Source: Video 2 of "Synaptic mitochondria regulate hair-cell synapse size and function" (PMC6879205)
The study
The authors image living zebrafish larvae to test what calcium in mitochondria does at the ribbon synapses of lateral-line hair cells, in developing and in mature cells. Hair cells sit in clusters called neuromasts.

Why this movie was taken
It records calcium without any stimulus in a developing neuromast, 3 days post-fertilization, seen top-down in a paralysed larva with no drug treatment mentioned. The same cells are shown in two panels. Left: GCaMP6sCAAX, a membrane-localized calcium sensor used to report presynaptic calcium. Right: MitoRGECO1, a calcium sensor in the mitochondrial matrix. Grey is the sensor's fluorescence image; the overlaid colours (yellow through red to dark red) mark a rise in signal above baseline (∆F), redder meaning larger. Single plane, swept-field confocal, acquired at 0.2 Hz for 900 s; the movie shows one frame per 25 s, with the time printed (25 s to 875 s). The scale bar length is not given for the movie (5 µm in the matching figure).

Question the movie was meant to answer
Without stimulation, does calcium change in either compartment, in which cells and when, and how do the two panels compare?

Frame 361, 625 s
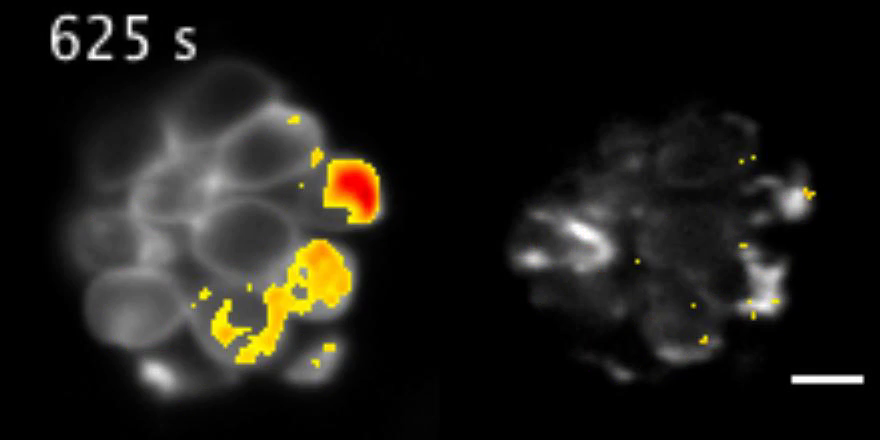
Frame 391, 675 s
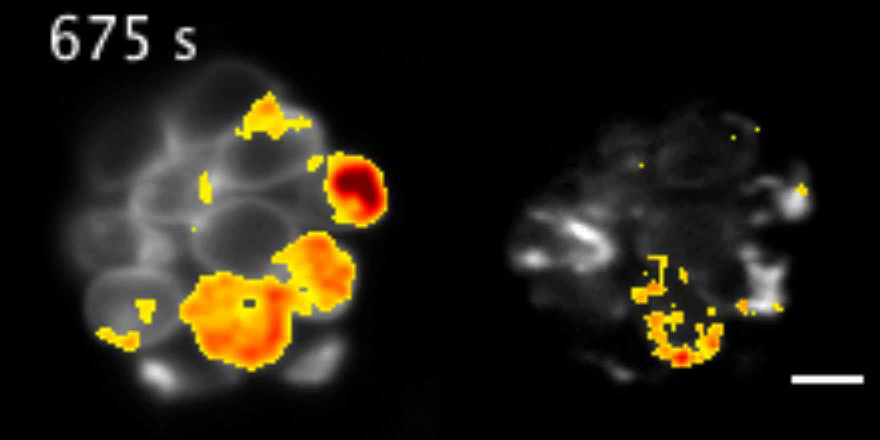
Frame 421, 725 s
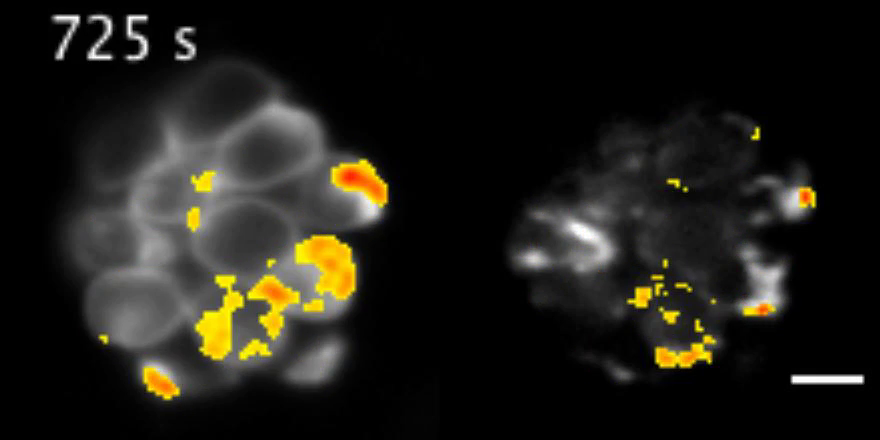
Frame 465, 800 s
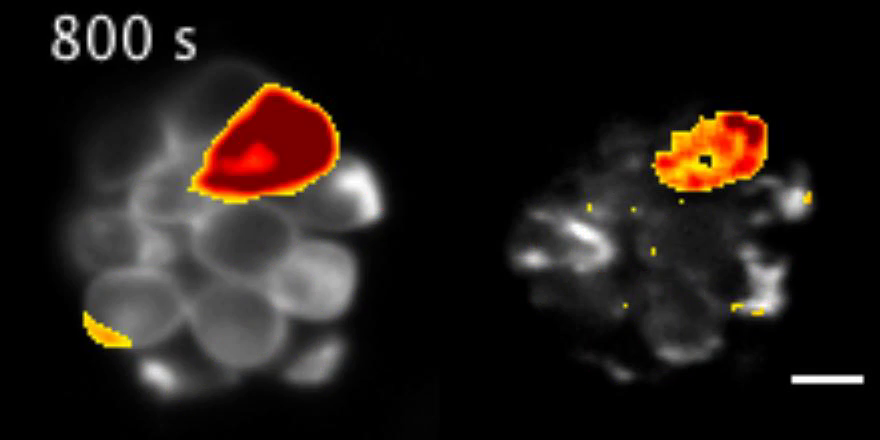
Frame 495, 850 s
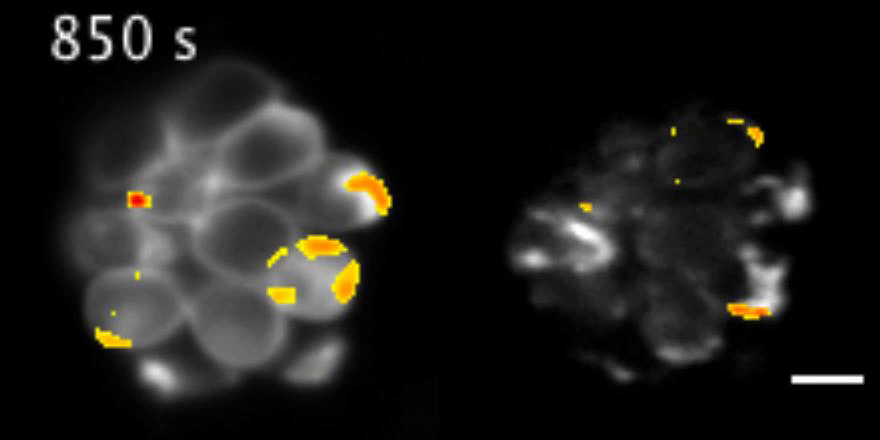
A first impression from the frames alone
One cell goes from partial edge bouts to a whole-cell eruption in both compartments. Seen: the cell has partial membrane rises along its outer edge at 525-550, 650-700 and 775 s, with only matrix flecks. At 800 s GCaMP6sCAAX is near maximal over the whole profile and MitoRGECO1 fills most of the interior. At 825 s the membrane rise is a broken ring while the matrix stays high, and both are near baseline at 850 s apart from matrix specks at the outer margin. No other bout in the movie starts from such a quiet matrix and loads it so fully. Established: MICU proteins can give MCU a calcium threshold. Inference: this may be a different class of event (a regenerative spike, store release or mechanical deflection) rather than a larger version of the usual bouts; the partial bouts may be failed versions of it.

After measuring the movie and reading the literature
One hair cell's big calcium burst, already plotted
One immature hair cell (1 of 8 tracked) gave a single large calcium burst that also loaded its mitochondria; the event is real but is the paper's own example trace, and neither a separate class of event nor an uptake threshold is shown.

What cannot be tested comes first. There is one event, in 1 of 8 cells measured, in one movie; no drug, mutant, raw 5 s frames or second neuromast is available for it, so its cause is open.

The event is real. In a 3-day-old unstimulated neuromast, one cell near the upper right margin goes from 21% membrane colour at 775 s to full coverage at 800 s, 51% at 825 s and none at 850 s. Its matrix goes from 1% to 99%, 91% and 6%; an independent outline agrees. Colour elsewhere did not rise at 800 s, so the field did not jump.

The framing is weaker. Colour appears only above a fixed raw cutoff on a static grey picture. Resting brightness predicts the coloured pixels of the small bouts in 5 of 5 frames at 525-700 s (AUC 0.80-0.93), though less at 775 and 825 s (0.67, 0.65). The edge pattern may therefore be a small whole-cell rise seen through a cutoff.

A separate class is not shown. Among 40 bout peaks the largest gap is not significant (p = 0.20), and cell 6 nearly matches cell 5 (0.78 against 0.86). Yet within cell 5 nothing lies between 0.23 and 0.86, and the published trace has a slow foot and abrupt rise, so a regenerative spike remains possible.

A matrix threshold is not shown either, nor is proportional uptake. Of 14 bouts from a quiet matrix, 3 loaded it visibly and 11 hardly did. Size and loading correlate modestly (rho 0.54, p = 0.046; p = 0.10 with larger ROIs). In cell 5's trace small bouts carry relatively less matrix signal, and one equal matrix bump occurs with no membrane bout. Evoked peaks of 136 cells are fitted by a line in Fig. 2B.

The source paper uses this event as its example: Fig. 4A and A' second window, and traces of cell 5 in Fig. 4A'''. It reports the linked rise and fall and its loss in isradipine, shown in a 6 dpf neuromast. PMC9112283 shows that spontaneous presynaptic calcium at 3 dpf needs CaV1.3 and mostly transduction.

Left over: the matrix clears in tens of seconds, against about 5 min after evoked stimulation, and both traces settle low afterwards. Sensor, bleed-through or focus could explain this. The finding is ordinary and already in print.

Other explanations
1. Distinct regenerative CaV1.3 spike or burst (about 30%). For: slow foot, abrupt rise, event 4-6 times its other bouts in the trace, none between. Against: 1 event, 5 s sampling, no size gap across cells.
2. MICU-type uptake threshold (about 15%). For: 11 of 14 quiet-matrix onsets load little; small bouts in cell 5 have relatively less matrix signal. Against: the display itself imposes a cutoff; strong onsets in cells 6 and 12 stay matrix-quiet while a weaker one in cell 10 (0.39) loads, which one common threshold would not give. Fig. 2B fits evoked peaks of 136 cells with a straight line, but its shaded inactive range leaves a threshold possible.
3. Store release as source (about 5%). Against: isradipine abolished both signals, shown in one 6 dpf neuromast, when activity is rarer, so a weak control; cav1.3a mutants and isradipine at day 3 are stronger. Not tested on this event.
4. Transduction-channel opening as upstream trigger (about 50%, not exclusive). For: a check. A stray deflection is unlikely to hit one cell only; no neighbour rose. Untested here.
5. Focus shift or damage of this one cell (about 7%). Against: two sensors with different time courses; signal returns. Open: both traces end below earlier levels.
6. Green-to-red bleed-through or sensor outside mitochondria (about 10% as a contributor). For: the matrix colour fills 99% of its outline and correlates only 0.25 with the static mitochondrial image. Against: matrix stays high at 825 s (0.367) when membrane has fallen (0.117).
Percentages overlap and need not sum to 100.

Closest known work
Nearest: PMC6879205 (opened; source) plots this same event. Left as new: nothing about the event; only an untested remark on its fast matrix recovery and low after-level.
PMC9112283 (opened): spontaneous calcium in immature lateral-line hair cells at 3 dpf every 3 s, mean hair-cell event 14.22 s, presynaptic activity needs CaV1.3 and transduction. Same activity; no mitochondrial imaging in the passages read.
PMC6345563 (opened): evoked cytosolic and mitochondrial calcium; mitochondria rise later and decay slower. Evoked, not spontaneous.
PMC7612129 (opened): spontaneous afferent firing and evoked hair-cell calcium; no mitochondrial signal in the passages read.
Not opened, abstracts only: PMC6262317, PMC6077211, PMC9929643 (calcium action potentials in mouse inner hair cells); PMC8770932 (SK current patterns spontaneous action potentials in chick hair cells).

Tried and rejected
Whole-field motion or focus jump: rejected. Movement check on the grey layer: impossible, static. 'No other bout starts from a quiet matrix': rejected, 3 of 14 such onsets load, cells 5, 9, 10. Two size groups: largest gap not significant, three ROI sizes; thresholded and clipped scores, so it cannot rule out two groups. My own claim of proportional uptake in small bouts: withdrawn after finding an equal matrix bump without a membrane bout. Digitising the figure in the sandbox: file not there, so trace values are by eye. Video 1: no spontaneous calcium to test.

